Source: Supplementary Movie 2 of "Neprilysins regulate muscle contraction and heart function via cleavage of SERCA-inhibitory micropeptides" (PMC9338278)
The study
The authors raise or lower the level of the peptidase Neprilysin 4 (Nep4) in Drosophila heart and body wall muscle, and test what this does to muscle contraction, heart function and calcium handling.

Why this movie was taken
It is one of four representative heart recordings of adult flies: driver control (Movie 1), extra active Nep4 (this movie), extra catalytically inactive Nep4 (Movie 3) and nep4 knockdown (Movie 4). Here the cardiomyocyte driver tinC-Gal4 expresses active Nep4 (label: tinC-Gal4 > UAS-Nep4). By the methods, the flies are 1-week-old males, opened from the ventral side as semi-intact preparations with the heart (dorsal vessel) left in place, in artificial hemolymph. Single greyscale panel from a high-speed camera, 10x objective; no fluorescent marker. The recording lasts 30 s; the file has 5999 frames. No clock or scale bar is printed.

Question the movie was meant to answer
How does the heart beat over the 30 s in this genotype, in rate and in regularity?

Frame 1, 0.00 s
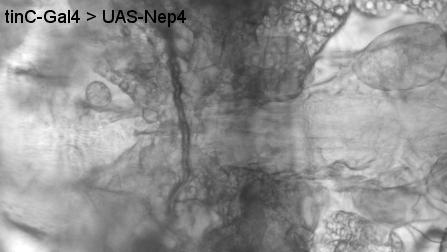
The heart of an adult fly is a tube one cell layer thick, whose paired cardiomyocytes pump hemolymph along the dorsal midline. Here it probably runs lengthwise through the pale, finely striated band, which is clearest between the large, smooth oval cells beside it. Those cells are probably pericardial nephrocytes, which filter hemolymph, while the droplet-packed cells farther out look like fat body. The fibres that fan towards the tube may be alary muscles, which suspend it. The smaller round cell beside them could be another nephrocyte, but one frame cannot identify it.

In fly hearts generally, the beat is myogenic: calcium enters the cardiomyocytes and is released from the sarcoplasmic reticulum, the circular myofibrils shorten, and the pump SERCA returns calcium to the store so the wall can relax. Small inhibitory peptides, the sarcolambans, restrain SERCA. Nep4 cuts peptides, so extra active enzyme in cardiomyocytes could plausibly disturb calcium cycling, and with it rate or rhythm.

At this moment the tube is intact and still in place among its neighbouring tissues. Its walls are only partly resolved through the overlying tissue, so a single frame cannot tell systole from diastole. Movement of the wall and attached cells will have to report the beat.

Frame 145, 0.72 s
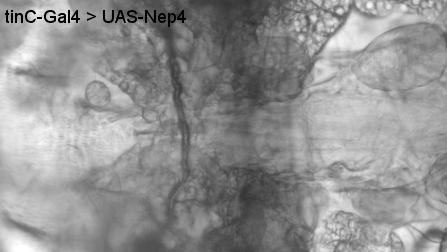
The heart completes one beat: its cardiomyocytes shorten and relax again within about 0.3 s. A weaker movement comes first. Between 0.1 and 0.25 s the lower trachea and nearby tissue are tugged slightly along the tube, away from the large nephrocyte, without the walls drawing inward; another muscle attached here is a likelier source than the heart. From 0.35 s the tube edges move inward, most clearly beside the small round cell, which is pulled toward the midline and half covered. The large nephrocyte shifts at the same time. By 0.40 to 0.45 s the dark strand crossing the tube, probably a trachea, is also carried lengthwise toward the nephrocyte, about half as far as the small cell. The beat therefore pulls on attached tissue as well as closing the tube, and everything springs back, which rules out drift.

Recovery is well under way at 0.48 s and almost complete by 0.60 s, after which the tube rests. The calcium that triggered shortening was therefore probably cleared quickly, largely by SERCA, so this beat gives no sign of stalled relaxation. The opening frame, which matches this resting shape, was probably diastole. One beat cannot yet give a rate or show regularity.

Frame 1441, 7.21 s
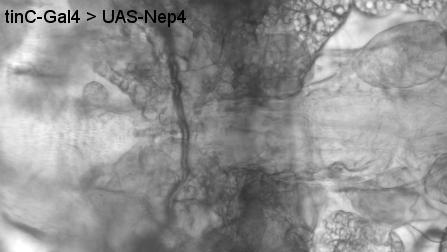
The heart beats steadily but ever more slowly, then begins another systole at the end of this interval. Eight full beats follow the first, peaking near 1.0, 1.7, 2.4, 3.1, 3.8, 4.6, 5.4 and 6.3 s. Their intervals lengthen from about 0.65 to 0.9 s, so the rate falls from roughly 95 to 67 per minute. Each contraction is about as large as the one before and relaxes as briskly, so pacemaker timing is changing rather than the cardiomyocytes' force or calcium clearance.

The tube rests from 6.49 to 7.12 s, with the small round cell sharply outlined and the wall folds slack. By 7.21 s the wall is moving: the small cell is dimmed and partly covered, and the large nephrocyte's outline is displaced, while the trachea has not yet shifted. The segments beside these two cells start almost together, within about 0.01 to 0.02 s, as in the preceding beats. Rapid, nearly synchronous calcium release along this stretch of heart would explain that.

A gradual lengthening of every cycle suggests that pacemaker excitability is fading, though fatigue of the preparation is an alternative. Whether extra Nep4 contributes needs the control.

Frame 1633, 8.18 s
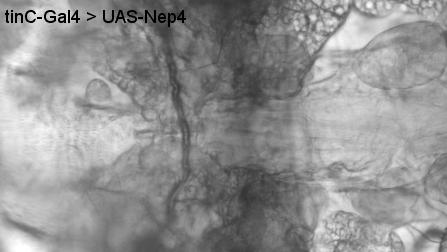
The heart finishes the beat begun at 7.21 s, which peaks near 7.3 s, and rests again. It came about 1.03 s after the previous beat, the longest cycle so far, so the progressive slowing continues. At 7.45 s the cardiomyocytes are in late relaxation: the small round cell is already sharp but still displaced along the tube, and the wall is more deeply creased. Both have nearly returned by 7.55 s, about 0.34 s after the onset, much like the first beat.

The wall then stays relaxed until 8.18 s. The large nephrocyte keeps edging away from the midline, as expected if the tube is refilling. At about 8.05 s the trachea near the small cell jerks a little and the cell itself shifts very slightly, within 0.1 s. No inward pull of the wall accompanies this, so it is too fast for passive settling and too local for a beat; a neighbouring muscle fibre is the likely source.

No new beat has started for 0.97 s since the onset. With relaxation again brisk, the delay probably lies in triggering the next excitation. Only the control can link it to Nep4.

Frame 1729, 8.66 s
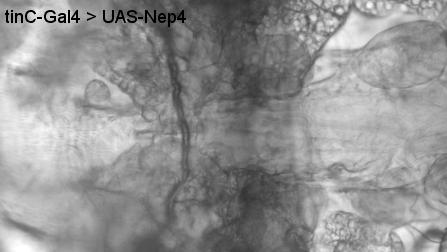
The heart stays in diastole: no beat begins between 8.18 and 8.66 s. The small round cell keeps its sharp outline and settles back after the small tug near 8.05 s. Neither the wall folds beside it nor the large nephrocyte is drawn inward; the nephrocyte instead moves a little farther from the midline, so the relaxed tube is probably still filling.

The interval since the systole began at 7.21 s is now more than 1.45 s, longer than any of the cycles before it, which had stretched only from about 0.65 to 1.03 s. This is therefore not one more step of a steady slow rhythm: at least one expected beat has failed to come. The cardiomyocytes show no partial shortening, so cytosolic calcium has probably stayed low and the membrane has not reached threshold. This strengthens the idea that the fault lies in initiating beats rather than in relaxing. A single dropped beat and the start of a longer arrest would look the same at this point.

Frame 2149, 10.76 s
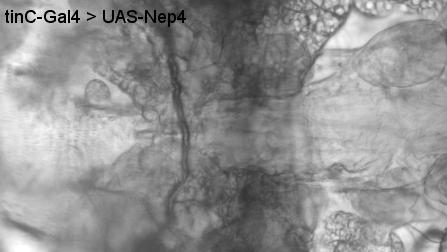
The heart is arrested in diastole: no beat occurs anywhere between 8.66 and 10.76 s, so the cardiomyocytes have now been still for about 3.4 s since the systole near 7.3 s. The small round cell keeps a sharp outline and a fixed place beside the wall. The only quick movement is another slight jerk of the trachea near the small cell at about 8.9 s, like the one at 8.05 s, and again the wall does not close.

The large nephrocyte moves slowly farther from the midline, and the opposite wall edges outward too. This fits passive filling of a relaxed tube that is no longer being emptied, helped by elastic recoil.

The pause is already more than three times the longest earlier cycle, which makes it an arrest rather than a slow beat. The tube keeps widening instead of tightening, with no sign of sustained contracture. Resting calcium is therefore probably low, which again points to failed excitation rather than failed relaxation.

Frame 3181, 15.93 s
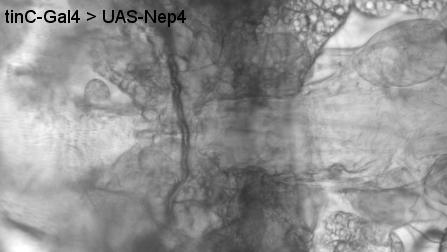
The heart remains arrested in diastole from 10.76 to 15.93 s, and the pause since the last systole has reached about 8.6 s. The small round cell keeps its outline and is neither pulled inward nor covered. At about 12.0 s the trachea near the small cell jerks slightly once more, in the same direction and at the same place as at 8.05 and 8.9 s, while the heart wall does not contract. A single muscle fibre near the tube twitching now and then could explain such a repeated, local pull; the heart itself does not follow.

The large nephrocyte creeps a little farther from the midline and then stops, so the tube has probably reached its fully filled, passive width. The fold under the small cell softens slightly over the same time.

Resting tone has not visibly risen, so cytosolic calcium is probably low. A relaxed, filled heart that simply does not fire again points to a loss of pacemaker drive; only the control can tie this to Nep4.

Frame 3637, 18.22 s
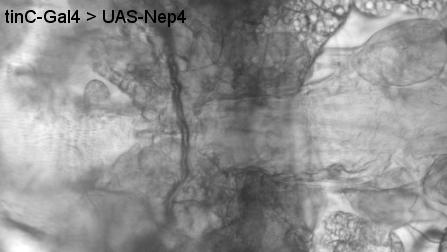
The heart is still arrested in diastole from 15.93 to 18.22 s, about 10.9 s after its last systole. The small round cell stays uncovered beside the wall, and the edge of the broad cell or tissue lobe across the midline holds its place. A faint tug near 16.4 s shifts the field slightly along the tube and recovers within about half a second, but the walls do not draw together, so it is not a beat. The lower border of the small cell has softened very slightly, probably through slow settling or a small focus change.

The heart's outline is now almost stationary: the slow outward movement of the large nephrocyte has nearly stopped, as expected once filling is complete. The wall keeps its relaxed shape, so the cells are probably waiting for excitation with low cytosolic calcium. A stop of this length cannot be explained by the gradual slowing of earlier cycles alone. Nep4's part in it still depends on the control.

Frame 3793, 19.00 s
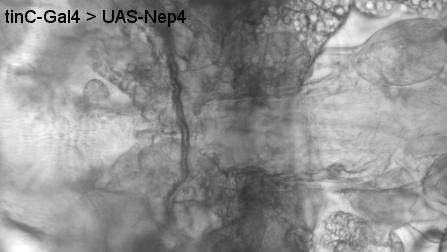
Tissue beside the arrested heart is tugged at about 18.25 s, but the heart does not beat. Within 0.1 s the large nephrocyte and the neighbouring tissue lobe move along the tube toward the small round cell and slightly away from the midline, and the wall fold beneath the nephrocyte deepens. In the beats, tissue is instead pulled along the tube toward the nephrocyte and the small cell is drawn inward and covered. Here that cell shifts by only a few percent of its diameter and stays uncovered, and the trachea hardly moves.

The time course also differs from a beat. The pull peaks near 18.3 s, has recovered by only about half at 18.6 s and still lingers at 18.85 s, whereas beats are over in about 0.3 s. An alary or body-wall muscle pulling on the nephrocyte's attachments is therefore likelier than a shallow cardiac contraction. Alary muscles need not contract in step with the heart (PMC10822924).

The nephrocyte stays slightly farther from the midline afterwards. The arrest thus continues to 19.00 s, about 11.7 s after the last systole, and this event says nothing about whether the cardiomyocytes can still be excited.

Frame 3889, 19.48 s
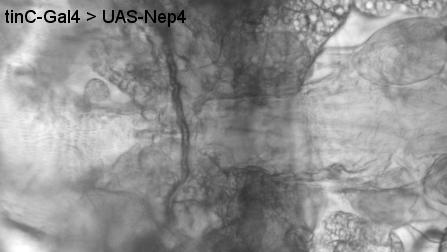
The heart stays arrested from 19.00 to 19.48 s, while a small local tug moves the trachea and the small round cell. At about 19.2 s the trachea beside this cell jerks slightly, within 0.1 s, in the same direction as at 8.05, 8.9 and 12.0 s, and then begins to return. The small cell shifts by about 2% of its diameter at the same moment, and its lower border becomes clearer by about 19.32 s, probably because the pull tilts it into focus. In the strong beats the cell was pulled inward and covered, so this is neither a contraction of the tube nor slow recoil after one.

The large nephrocyte barely moves, so the pull acts at one place. A repeated movement so alike in direction, size and site probably comes from one muscle fibre near the heart, although its identity is a guess.

The heart wall does not answer it. About 12.2 s after the last systole the cardiomyocytes are still relaxed, cytosolic calcium is probably low, and the missing step is again excitation.

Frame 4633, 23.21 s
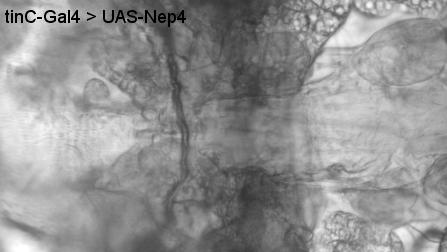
The heart remains arrested in diastole through the whole of 19.48 to 23.21 s, bringing the pause since the last systole to nearly 16 s. The small round cell is never pulled inward and covered, and the wall folds hold their places. Faint tugs pass at about 20.95 s and between 21.7 and 21.9 s, moving neighbouring tissue only slightly and without closing the tube. Such brief pulls continue while the heart is silent, which suggests that other muscles in the preparation are still active and that the failure is specific to the heart's own excitation.

The lower border of the small cell, clear at 19.48 s, is indistinct again. No beat has intervened, so small tilts of the cell during these tugs, or of the focus, explain it better than recoil of the heart wall.

The tube keeps its wide, relaxed shape with no rise in tone, consistent with low resting calcium. Nep4's role still needs the control.

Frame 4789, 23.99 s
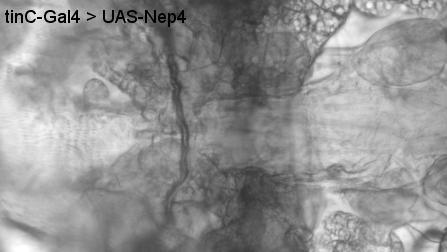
A stronger tug pulls tissue beside the arrested heart, but the heart does not beat. Between 23.21 and 23.34 s the broad tissue lobe across the midline from the small round cell blurs, and a pale slit opens along its edge beside the trachea. The lower trachea bends clearly, by about a tenth of the small cell's diameter, moving lengthwise away from the large nephrocyte and away from the midline. The wall beside the nephrocyte, the fat body and the small cell follow in the same lengthwise direction, though less for the small cell. This is opposite to the beats, which carry these tissues toward the nephrocyte and draw the walls inward.

The pull peaks near 23.35 s, has about half recovered by 23.5 s and leaves a trace beyond 23.7 s, slower than a heartbeat's relaxation. It resembles the small tug at the start of the recording, before the first beat. An alary or body-wall muscle on the side of the lobe is therefore the likeliest source; weak or local cardiac activity is not excluded but would not explain the reversed direction.

The arrest continues to 23.99 s, about 16.7 s after the last systole.

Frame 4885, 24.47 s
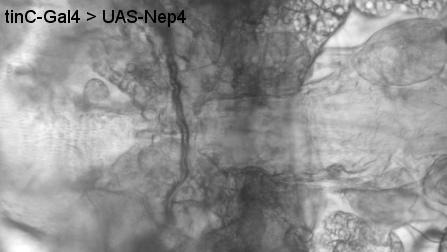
The heart stays arrested in diastole from 23.99 to 24.47 s, now more than 17 s after its last systole. The small round cell is not pulled inward, and the wall folds, the large nephrocyte and the tissue lobe that moved in the last event all hold their places. At the end of the interval, from about 24.4 s, the trachea near the small cell jerks slightly, as at 8.05, 8.9, 12.0 and 19.2 s, and the cell's lower border becomes at most slightly clearer with it.

These tugs recur while the heart is silent and none has been followed by a beat. They therefore do not act as a trigger here, and stretching the tissue around the wall is not enough to restart it.

The wall shows no cardiac contraction or rise in tone, so cytosolic calcium is probably low and the cardiomyocytes are waiting for excitation. The rhythm is plainly irregular, but Nep4's part is not settled.

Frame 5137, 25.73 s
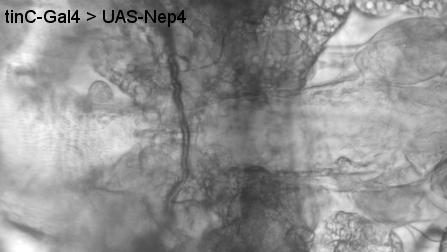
The heart ends its arrest with a strong contraction, about 18.4 s after the last systole. From 24.47 to 25.64 s the cardiomyocytes show no shortening, but by 25.73 s both sides of the tube have moved beside the large nephrocyte. A dark knot on one wall is drawn toward the midline, and the slack folds beside it are pulled nearly straight. On the opposite side, a fibre beside the nephrocyte, probably part of an alary muscle, becomes straight and sharp, and the nephrocyte's edge is displaced and flattened. The small round cell has shifted only slightly, and the trachea has barely moved yet.

The fast onset, under 0.09 s, again suggests rapid calcium release across many cells. No series of growing contractions leads up to it, so force did not have to recover step by step: the myofibrils were ready and the trigger was missing.

The beat before this came after a cycle of about 1.03 s, so this pause is some eighteen times longer. The heart is therefore markedly arrhythmic in this fly, although Nep4's part is not settled.

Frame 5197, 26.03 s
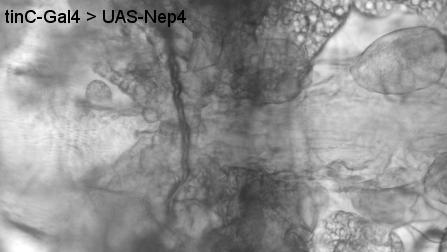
The heart completes this strong beat as a contraction that probably travels along the tube rather than striking everywhere at once. The segment beside the large nephrocyte was already shortening at 25.73 s, but the small round cell is pulled inward only by 25.78 s, a lag of about 0.04 s. The last beats before the arrest began almost together in the two segments, so the heart has restarted with a different activation order. A new or shifted pacemaker site, with gap-junction spread from the nephrocyte side, could explain this; uneven mechanical load on the filled tube is an alternative.

Relaxation does not follow that order. The small cell is mostly uncovered by 25.93 s, while the nephrocyte, though sharp again by 25.88 s, is still held well toward the midline. The two segments relax nearly together, with no delay on the small cell's side.

The small cell and the trachea are also pulled along the tube toward the nephrocyte, the trachea about a quarter farther than in the last beats before the arrest. A fuller, more stretched tube may contract more strongly.

By 26.03 s the wall folds are slack again and the small cell is almost back in place, about 0.3 s after onset, with no sign of stalled calcium clearance.

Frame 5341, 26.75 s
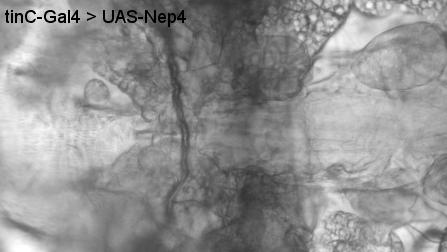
The heart is in diastole, and its tube appears to keep widening slowly after the quick relaxation. From 26.03 to 26.75 s the cardiomyocytes make no visible contraction, but the large nephrocyte moves steadily away from the midline, as does the edge of the neighbouring tissue lobe. The fold on the opposite wall shifts slightly the other way, while the trachea stays in place, so simple drift is unlikely. The small round cell settles only a little.

This is probably passive refilling, helped by elastic recoil of the wall and pull from the alary muscles. It supports the filling suggested at 10.76 s. A slow loss of residual muscle tone, or tilting of the nephrocyte, whose tip blurs, remains possible. Recovery at 26.03 s was therefore only the fast phase, and this later movement alone does not show slow calcium clearance.

No new beat has come for just over 1 s since the last onset, a local rate below about 60 per minute. This again fits infrequent excitation, but not yet a verdict on regularity.

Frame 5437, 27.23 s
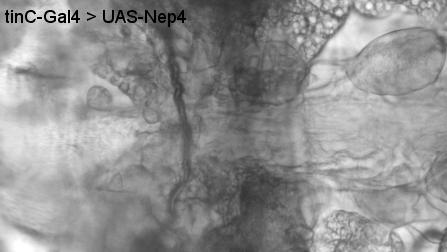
The heart beats again, and excitation probably spreads along the tube as in the previous beat. The cardiomyocytes stay relaxed until 26.99 s. By 27.07 s the segment beside the large nephrocyte is shortening, its wall folds drawn out lengthwise, while the small round cell has hardly moved. By 27.15 s that cell is pulled toward the midline and the nephrocyte, and is mostly covered. Seeing the same order twice since the restart strengthens the case for travelling contraction, though uneven load remains possible.

At 27.23 s the small cell is largely uncovered, so relaxation is again quick. The nephrocyte lies nearer the midline than at 26.75 s, as expected if this beat emptied a tube that had been refilling.

This first interval after the arrest is about 1.3 s, roughly 46 per minute. It is far shorter than the pause of about 18.4 s that preceded it, but longer than any cycle before the arrest, which reached 1.03 s at most. The pacemaker is therefore working again but has not regained its earlier pace; attributing this to Nep4 still needs the control.

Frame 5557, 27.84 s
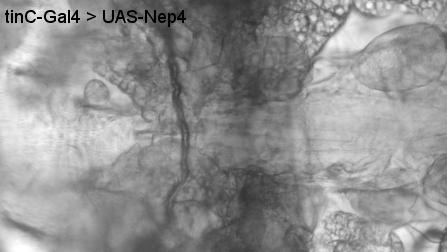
The heart finishes the beat that began near 27.0 s and returns to diastole, again in a fast phase and then a slow one. At 27.23 s the small round cell was still displaced toward the midline and the folds beside the nephrocyte segment were still partly drawn out. By 27.33 s the cell is back beside its wall and these folds are slackening, so most relaxation is over about 0.3 s after onset, as in the previous strong beat.

Through 27.84 s, the large nephrocyte then edges farther from the midline, while the small cell and trachea hardly move. This repeats the slow outward movement seen by 26.75 s, which strengthens the case for passive refilling and recoil, although the nephrocyte's softer outline means tilting may contribute.

No new beat has started for at least 0.77 s. Prompt relaxation after two successive strong beats makes impaired calcium clearance less likely here. The rest is still too short to test whether the 1.3 to 1.4 s interval repeats.

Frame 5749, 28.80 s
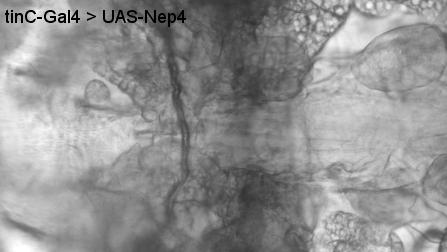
The heart fires another strong beat sooner than the last one, so the restarted rhythm is speeding up. Contraction starts near 28.0 s. By 28.08 s the small round cell is pulled toward the midline and along the tube toward the large nephrocyte, whose segment is also displaced. The small cell is still partly covered at 28.17 s, almost back by 28.26 s and settled by 28.35 s.

The interval is about 0.97 s, roughly 62 per minute, against about 1.3 s for the one before, and it has come back into the range of the last cycles before the arrest. Gradual recovery of pacemaker excitability could explain this; it is hard to blame relaxation, which again is prompt.

The segment beside the nephrocyte again starts first, by about 0.03 to 0.04 s. That lag is shorter than one camera interval, but it agrees in direction and size with the two beats before, which favours the same activation order. The heart then rests through 28.80 s in nearly its previous diastolic shape, without visible contracture.

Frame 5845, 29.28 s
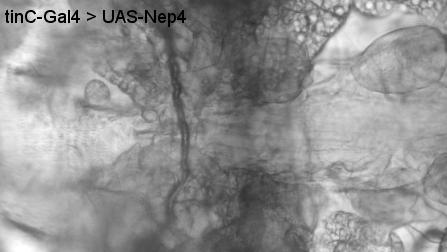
The heart beats again, the fourth beat in a row since the restart in which the segment beside the large nephrocyte leads the one beside the small round cell. By 28.88 s, or slightly before, the nephrocyte's segment is shortening and the wall folds there are drawn out lengthwise, while the small cell has barely shifted. By 28.96 s that cell is pulled toward the midline and half covered. This repeated order favours a travelling wave of excitation, probably through gap junctions, though uneven load is not excluded.

The small cell is nearly back by 29.04 s, so calcium is probably again cleared promptly. The heart then rests, with the nephrocyte and neighbouring lobe slightly nearer the midline than before the beat, as expected if the tube has emptied and not yet refilled.

This interval is about 0.83 s, roughly 72 per minute, shorter than the 0.97 s and 1.3 s before it. The heart is therefore accelerating beat by beat, the reverse of its slowing before the arrest. Whether Nep4 causes the instability needs the control.

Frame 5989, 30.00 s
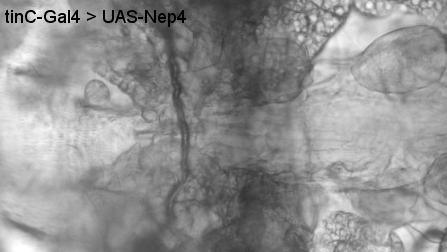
The heart fires another full beat after its shortest interval since the restart, then ends the recording relaxed. The cardiomyocytes are still at rest at 29.52 s. By 29.64 s the small round cell is pulled toward the midline and toward the large nephrocyte and is half covered, and the wall folds beside the nephrocyte are drawn out. The nephrocyte's segment again starts slightly earlier, so all five beats since the restart share this order. The small cell is almost back by 29.76 s and settled by 29.88 s.

This interval is about 0.72 s, roughly 83 per minute, close to the pace early in the recording. Contraction stays strong despite the shorter rest, so the sarcoplasmic reticulum probably refills with calcium quickly enough. The nephrocyte has less time to move outward between beats, as expected if each diastole now allows less filling.

The heart has thus made fifteen beats in 30 s, with intervals from about 0.62 s to one arrest of about 18.5 s. It slowed before stopping and sped up after restarting, so variable pacemaker excitability is the likeliest cause; blaming extra Nep4 requires the control and inactive-enzyme movies.

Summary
The heart is a tube of paired cardiomyocytes that shorten when calcium is released and relax as it is cleared, probably mainly by SERCA. It beat ten times between about 0.4 and 7.3 s, with intervals lengthening from about 0.65 to 1.03 s. It then stopped for about 18.5 s and restarted near 25.8 s with five strong beats, at intervals shortening from about 1.3 to 0.72 s.

The arrested wall stayed relaxed. The large nephrocyte and the opposite wall moved slowly away from the midline for several seconds, which suggests a filling tube and not contracture. Small tugs during the arrest were not beats: the two largest moved tissue along the tube in the opposite direction to a beat and recovered more slowly. Strong beats lasted about 0.3 s on both sides of the arrest, so the likelier fault is failed excitation, not weak force or blocked relaxation.

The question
For this fly, the movie answers clearly: the heart is markedly arrhythmic. Fifteen beats in 30 s average about 30 per minute, but that figure hides roughly 80 per minute before the arrest and 60 per minute after it. Intervals range from about 0.62 to 18.5 s.

The companion movies show what is unusual. The driver control beat about 46 times (mean interval 0.65 s) and the inactive-enzyme fly about 50 times (0.59 s), both without a pause. The nep4 knockdown fly was also irregular, with a pause of about 3 s. This fits a need for balanced Nep4 activity, but each movie is a single chosen fly, so cause and frequency need replicates.

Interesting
1. The heart slows progressively before stopping and speeds up progressively after restarting. This could mean that pacemaker excitability fades and recovers gradually, instead of a sudden block of conduction. The pattern is clear, the cause a guess. Recording membrane voltage and calcium together, with controls, would test it.

2. The activation order changes across the arrest. Before it, the segments beside the large nephrocyte and the small round cell begin almost together; in all five later beats the nephrocyte's segment leads by about 0.04 s. The lag is shorter than the camera interval but repeats. Fly hearts normally alternate between anterograde and retrograde beating (PMC12965717), so the pacemaker site may have shifted; a fuller tube with uneven load is an alternative. Calcium imaging along the whole tube could decide.

3. Small tugs near 8.05, 8.9, 12.0, 19.2 and 24.4 s repeat at one place, and larger ones occur near 18.3 and 23.3 s, none with a beat. Alary or body-wall muscles are the likeliest source, since transverse nerves reach the alary muscles (PMC12965717) and their contraction is not consistently tied to heart rate (PMC10822924). Separate calcium reporters in cardiomyocytes and alary muscles could test this.

